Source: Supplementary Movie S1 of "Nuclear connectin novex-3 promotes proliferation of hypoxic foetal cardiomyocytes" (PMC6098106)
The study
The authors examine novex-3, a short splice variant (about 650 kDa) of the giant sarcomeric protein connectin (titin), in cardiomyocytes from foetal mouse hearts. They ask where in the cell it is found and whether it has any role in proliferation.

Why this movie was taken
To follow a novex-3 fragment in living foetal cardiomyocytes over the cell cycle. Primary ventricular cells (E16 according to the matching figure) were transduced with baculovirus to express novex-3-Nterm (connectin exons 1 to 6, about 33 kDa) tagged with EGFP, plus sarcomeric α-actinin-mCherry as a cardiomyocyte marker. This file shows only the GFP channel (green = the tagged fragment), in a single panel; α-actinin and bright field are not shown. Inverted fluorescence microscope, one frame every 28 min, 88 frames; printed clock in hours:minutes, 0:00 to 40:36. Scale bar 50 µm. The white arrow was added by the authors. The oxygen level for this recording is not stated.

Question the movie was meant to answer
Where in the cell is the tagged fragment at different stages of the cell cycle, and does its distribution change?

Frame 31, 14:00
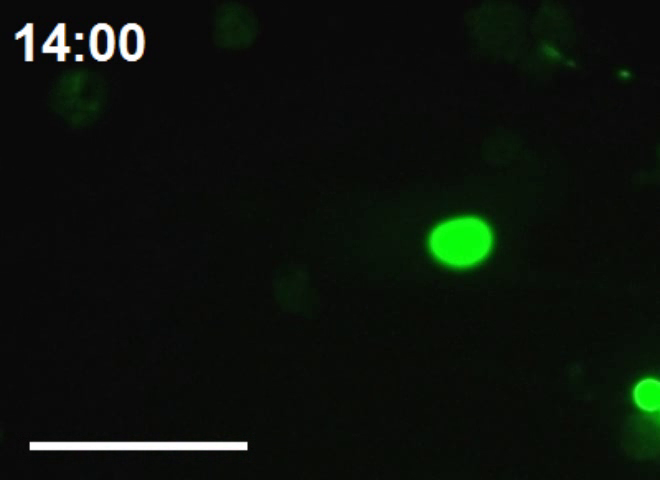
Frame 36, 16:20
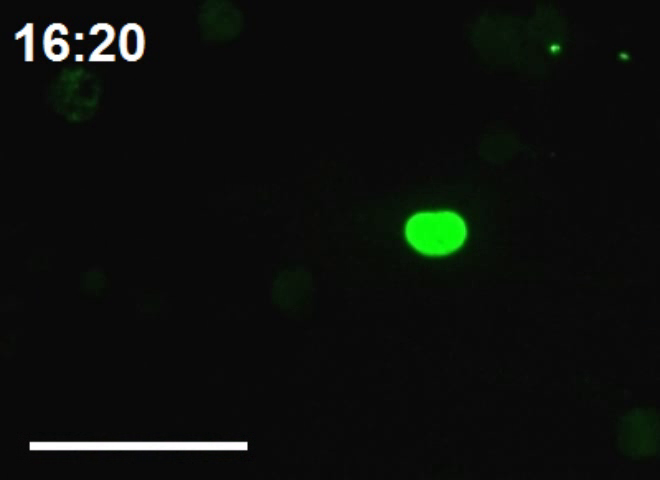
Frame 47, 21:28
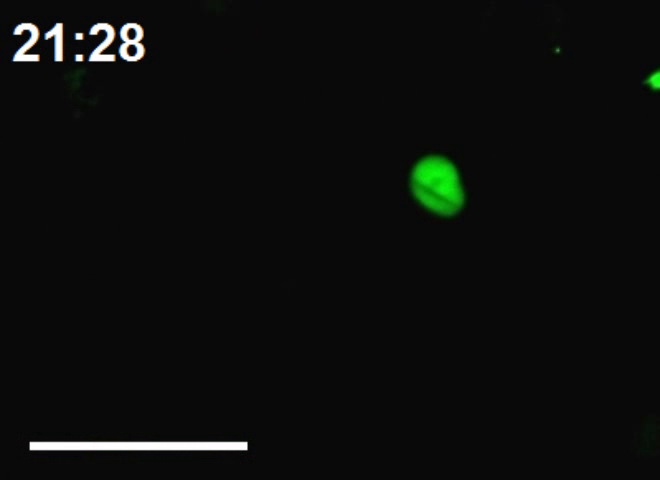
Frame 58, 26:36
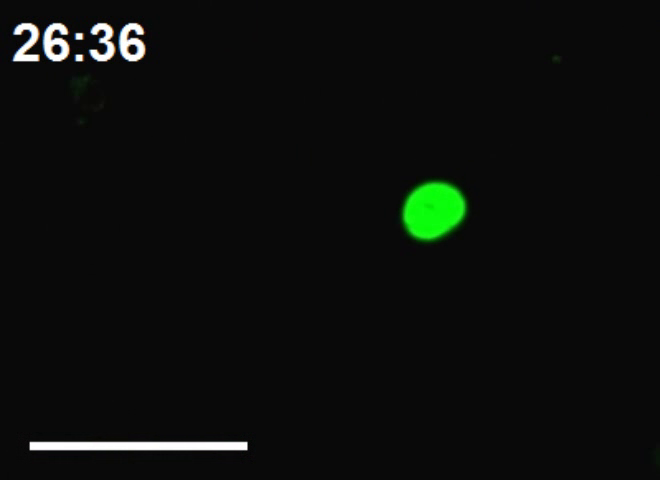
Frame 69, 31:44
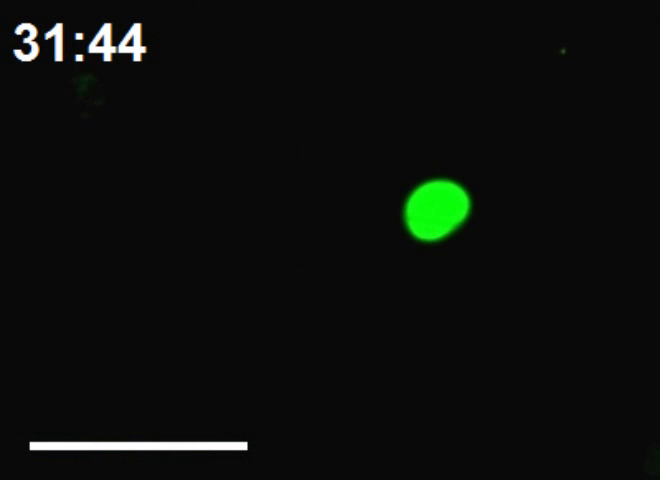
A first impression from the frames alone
A straight groove sweeps across the living interphase nucleus and slips off it. A straight band low in novex-3-Nterm lies near one edge of the nucleus at 21:28, crosses the middle by about 22:24 to 22:52, reaches the opposite edge by 24:16 and is gone by 25:40. The probable nucleolus stays inside throughout. According to the notes, the band nearly holds its place while the nucleus moves on, and a companion α-actinin strand continues in line with it. The likely reading is that the nucleus slides under a stiff myofibril that dents it and displaces nucleoplasm. A fixed envelope fold should have travelled with the nucleus. A soluble nuclear protein can thus act by accident as a reporter of load from sarcomeres on the nucleus.

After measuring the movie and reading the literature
A muscle filament sweeps a groove across a nucleus
In one living foetal mouse heart muscle cell, a straight dark groove crosses the fluorescent nucleus and disappears at its edge over about four hours, with a muscle-filament strand lying along it, while strand and nucleus move in opposite directions.

A foetal cardiomyocyte packs contractile filaments around a soft nucleus while it can still divide. This recording, made to follow a nuclear protein fragment through mitosis, shows one nucleus crossed by a groove before division. It is one passage in one cell; z-stacks, a lamin label and contraction or LINC tests are missing, so pressing and force are untested.

From 21:28 to 25:12 a straight dark band crosses the green nucleus, in 9 of 9 frames, and it is gone by 25:40. It is up to 25-30% darker than its flanks, 1-2 µm wide, at 30-39 degrees. Relative to the nuclear centre it travels about 8 µm, changing sides relative to the nucleolus. No pixel is saturated in frames 47-50. Entry was not seen, and saturation after 25:40 could hide a faint remnant.

The first reader's motion claim needs correcting. In four agreeing background patches the band moves about 5 µm and the nucleus about 2.5 µm the opposite way; a fifth patch gives the same directions and two registrations failed. The nucleus does not slide under a stationary bar.

The α-actinin channel links the band to a strand. Inside the nuclear outline, red is raised on the band in all 9 frames, and no shuffle of its track in 3,000 does as well. Continuation outside is weaker: marginal on the left (p 0.055), absent on the right (p 0.14). A second strand crosses with green changes of -12 to +6, against -21 to -52 for the band, so overlap alone does not make the groove; nor does red over the nucleus in frame 45. One of two daughter nuclei later shows a groove with a red strand about 1 µm away. S2 and S3 are the same cell and add no replication.

A fixed fold is unlikely. Rolling with a surface fold is harder to exclude. Actin, desmin or microtubules beside the α-actinin may do the work. Calling the nuclear protein a load reporter goes beyond the data.

The passages read of the paper and supplement, and Figs 2, 6 and 7, do not report the groove; Fig. 6a begins at 38:16. Filament-aligned dents are known: actin-cap fibres mark lamin A/C in stretched fibroblasts, and vimentin bundles align with grooves in 3T3 nuclei. What remains new is a single live example of a groove travelling across a cardiomyocyte nucleus with an α-actinin strand on it: a new case of a known kind.

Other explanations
1. Fixed envelope or chromatin fold carried with the nucleus: about 6%. For: none seen beyond the straight shape. Against: 8 µm sweep past the nucleolus at near-constant laboratory angle.
2. Nuclear rolling about an axis parallel to the band, carrying a surface fold over the top: about 10%. For: the nucleolus drifts slightly the other way; no z-stack. Against: red follows the band inside the outline, and a left outside strand follows it too, though only marginally by permutation.
3. Optical shielding or channel mixing: about 3%. Against: the groove is in the single-channel green file. A second strand raises red in 7 of 7 frames (+2.9 to +12.9), while green contrast is -11.9, +5.5, -0.2, -2.1, -6.3, +1.1, +0.7, against -21 to -52 for the band. Its -11.9 and -6.3 dips go the other way, and late green is near ceiling. The nucleolus, also green-poor, has R-B near zero in frames 47, 48 and 50, but 7-27 in the rest.
4. Drift, focus or display artefact: about 1%. The band lasts nine frames through changing focus, brightness and stage jitter.
5. The pressing element is a companion of the α-actinin strand (non-muscle actin, desmin or vimentin, microtubules): about 30%, a subset of the 80% and not separable here. PMC7590159 reports vimentin bundles coaligned with actin or microtubules over grooves.

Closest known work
Nearest: PMC5730574 (opened). Stretched mouse fibroblasts form apical actin cables that leave indentation marks in apical lamin A/C along individual fibres. Same: filament bundles dent the nucleus in line with themselves. Differs: non-muscle cells, lamin staining, external stretch; no groove followed across a nucleus in the passages read.
PMC7590159 (opened): grooves coaligned with vimentin bundles over 3T3 nuclei. Same: straight filament-aligned groove. Differs: stained fibroblasts; no α-actinin.
PMC8043254 (opened): dorsal actin cables couple to nuclei through TAN lines and move them. Same: moving dorsal cables. Differs: fibroblasts; the nucleus is carried along; no groove in passages read.
PMC12611788 (opened): sarcomere-nucleus strain coupling in adult cardiomyocytes, modelled lateral compression by myofibrils, and cited microtubule indentation. Same: cardiac load on nuclei. Differs: beat scale; no travelling groove in passages read.
PMC4258653 (attempted, not in the open collection): title only, from a reference list.
Left as new: one live groove moving across one cardiomyocyte nucleus with an α-actinin strand on it.

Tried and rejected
- Debris-spot and faint-cell fiducials and cumulative registration: unstable or error-accumulating. Two of seven bright-field patches failed in a check.
- Matching 12 of 18 profiles against 23% chance: kept only as a guide; frames are not independent. The permutation test in a check replaces it, and is strong inside the nucleus but weak outside.
- Right-hand extension of the strand: not supported, in a region crowded with striated myofibrils.
- Line search over frames 1-83: mostly saturated frames, so absence elsewhere is uninformative.
- My earlier wording that the groove leaves no mark: withdrawn, because frames 56-58 are at ceiling.
- The load-reporter claim: no calibration or perturbation; not supported.
- Ten searches returned no paper on a travelling groove in a cardiomyocyte nucleus, from openly licensed titles and abstracts only.

